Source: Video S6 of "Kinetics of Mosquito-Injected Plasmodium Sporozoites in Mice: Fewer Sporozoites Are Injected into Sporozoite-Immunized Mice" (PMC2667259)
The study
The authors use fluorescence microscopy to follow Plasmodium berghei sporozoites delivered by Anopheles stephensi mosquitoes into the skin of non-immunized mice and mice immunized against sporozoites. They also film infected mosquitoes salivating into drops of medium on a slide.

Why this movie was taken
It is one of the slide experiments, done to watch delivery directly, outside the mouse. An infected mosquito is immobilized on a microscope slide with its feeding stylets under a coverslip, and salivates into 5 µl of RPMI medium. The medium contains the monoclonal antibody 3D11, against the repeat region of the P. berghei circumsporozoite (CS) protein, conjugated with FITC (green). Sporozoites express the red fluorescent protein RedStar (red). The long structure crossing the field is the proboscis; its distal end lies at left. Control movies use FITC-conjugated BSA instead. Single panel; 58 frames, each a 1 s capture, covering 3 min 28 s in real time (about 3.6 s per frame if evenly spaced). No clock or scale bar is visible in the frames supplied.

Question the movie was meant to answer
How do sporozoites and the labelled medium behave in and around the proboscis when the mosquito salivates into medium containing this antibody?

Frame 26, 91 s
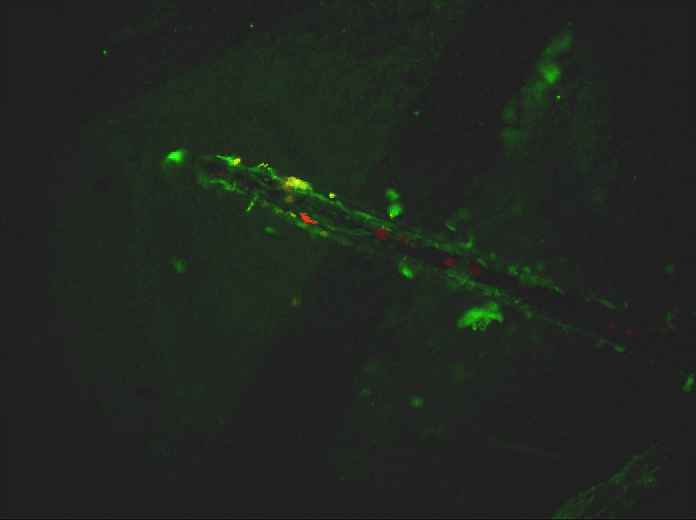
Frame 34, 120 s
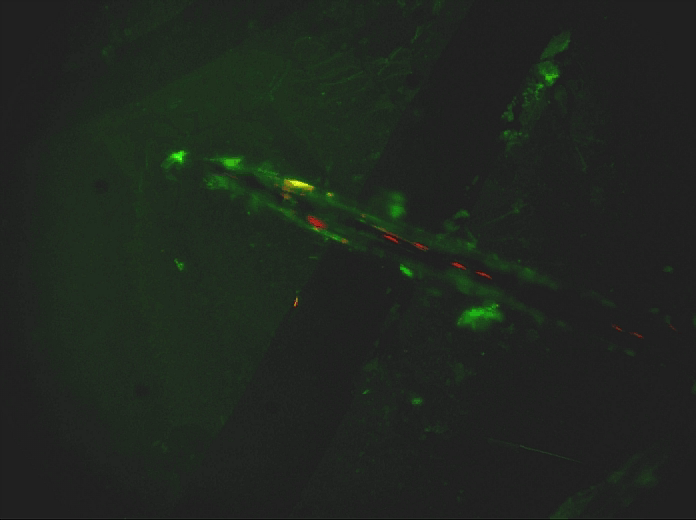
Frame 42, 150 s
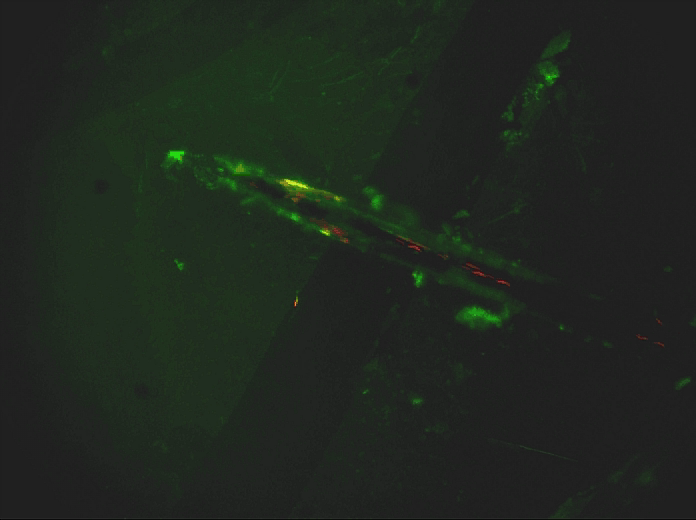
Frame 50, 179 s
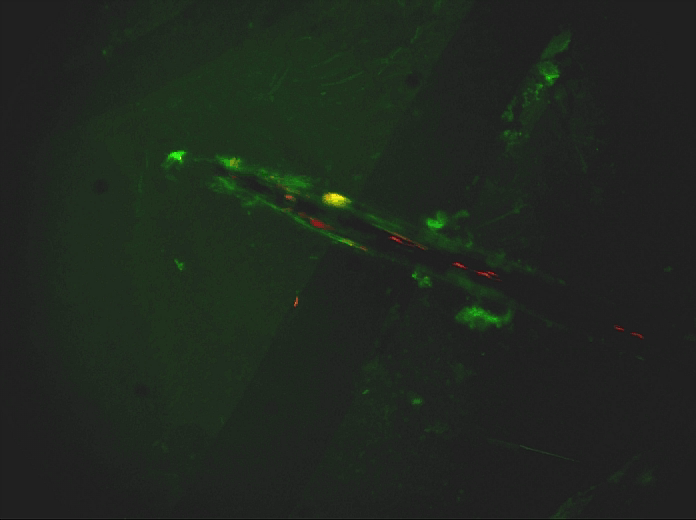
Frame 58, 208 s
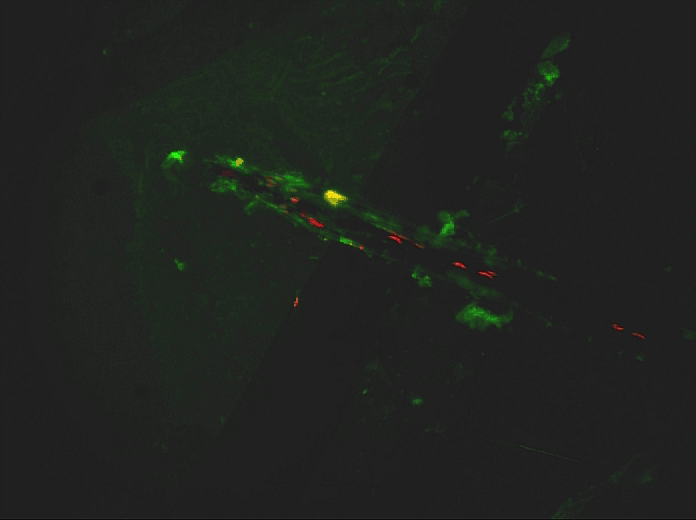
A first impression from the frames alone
One sporozoite leaves its rank and travels headward inside the proboscis, then docks beside a neighbour. Seen: from 131 s one RedStar-positive, FITC-poor sporozoite moves headward past file members that keep their own spacing. It gains about five parasite lengths in roughly 44 s. It then stays beside one member and shuttles with the file to 208 s. Known: delivery should carry parasites the other way, and sporozoites can glide at micrometres per second. Inference: with typical sporozoite lengths the average relative speed is about 1 µm/s, within the gliding range. It rejoins the same to-and-fro carrier when it stops, which argues for movement along a wall or second lane rather than bulk suction of the shared fluid. Suction up the food canal or ratcheting by another stylet remains possible. Active return travel within the mouthparts would be unexpected.

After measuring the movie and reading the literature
A malaria parasite slides backward inside mosquito mouthparts
In one mosquito, one malaria parasite inside the mouthparts slid about seven body-widths-at-half-brightness back toward the head past neighbours that kept their places; sliding mouthpart blades may have dragged it, but the movie cannot tell this from suction or the parasite's own gliding.

What could not be settled comes first. Whether the parasite moves itself needs non-motile parasites or beads, and faster imaging; neither exists here. The one available test of passive carriage, whether its steps match those of debris beyond what the file explains, did not confirm it: during the run, partial r with the FITC lump is 0.42 (n=7, p=0.20), and from frame 37 on it is -0.14 (n=16).

The event itself is real, as one event in one mosquito. One red, antibody-poor sporozoite in a line about 4 px beside the file moves 74 px headward relative to member A between frames 37 and 49, nearly eight times its 9.5 px width at half maximum. Members A, B and C keep their spacing to within 2-3 px (SD). Intermediate positions exclude two parasites trading focus.

Two details change. Slippage starts by about frames 31-34. And the parasite does not fully rejoin the file: its coupling to the shuttle falls from 1.06±0.07 to 0.43±0.14 during the run and is 0.56±0.21 afterward, with 5 px scatter against A where C has 1.3 px. The re-docking argument for wall-gliding is therefore weak.

The movie does show headward motion without motility. A RedStar-free FITC lump, apparently outside the shaft, shuttles in antiphase to the file (-1.15±0.14) and ends about 50 px further headward; a yellow blob and part of the lower coat also advance. In frames 38-41, with file, tip and background nearly still, the traveller gains 19 px, the lump 19.5, the lower coat 19-20 and the blob 11.5. But later, in frames 49-54, the lump advances 11-21 px while the traveller slips back 2-9 px; at frames 37-38 they move oppositely; in strong strokes the traveller goes with the file; and a far upper-edge band seems to move tipward.

I infer, at about 0.55, that oppositely stroking stylets, known from the literature, dragged it. Suction and gliding each keep about 0.2. Stylet identity and contact are untested.

In Video S5, three of three sporozoites inside keep their spacing and drift tipward; Video S4 shows none assignable to the inside. The paper reports suck-back and stasis, not this movement; Figure 7, the only slide-experiment figure, uses other movies. No paper found describes it, but Frischknecht 2004 was not available. It is a sound single observation whose cause remains open, most simply mechanical.

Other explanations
(1) Active gliding, about 0.2. For: T is the one parasite in the row that moves on its own; antibody-poor; 1.5-2.2 px/s would be near gliding speed if 1 px is about 1 µm (assumed); T's steps are not explained by debris steps. Against: RedStar-free debris makes headward excursions of like size without motility; T keeps about half the file's shuttle during the run; one 5 px/s step. The first reader's main argument, that it rejoins the same carrier, is not borne out.
(2) Suction along the food canal or another fluid lane, about 0.2. For: the authors say medium was sucked back; T's lane is offset from the file; partial coupling could come from fluid flow. Against: T halts and is not swallowed; no green streak seen advancing with T (inspection); the lump appears outside the shaft, so suction would not explain its creep.
(3) Two parasites changing focus, below 0.03: continuous positions.
(4) Drift or registration error, below 0.02: tip and background move 0-0.5 px in f38-41.

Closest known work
Nearest: PMC2667259 (opened), the source: same movie, reports suck-back and stasis; left as new is one parasite moving headward past a stable file, and material moving in antiphase. PMC7376018 (opened by keyword): maxillae and labrum alternate in opposite directions during insertion; no particles or parasites carried. PMC3521732 (opened by keyword): intravital An. gambiae stylets, one maxilla moving rapidly beside the labrum; no parasites tracked in the mouthparts. PMC6686039 (opened by keyword): sporozoites in fixed salivary glands and ducts; no live proboscis. Frischknecht et al. 2004 (the cited method; likeliest earlier description of sporozoites in the salivary canal) was not returned by the search and not read, so novelty is uncertain. Searches: checks.

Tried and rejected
A first strip axis missed the file, replaced. File registration is weak before about f20 (r 0.4-0.75); no claim on early frames. Threshold tracking of the lower red edge jumped between objects, replaced by band correlation; long-interval matches with r below 0.5 ignored. Step-by-step debris test: failed to confirm synchrony outside f38-43, so the earlier claim that debris and parasite creep together was narrowed. The simple raw correlation of T with the lump is negative (-0.77, f37-57) because T still follows the file. S4 recheck for inside parasites: none assignable.

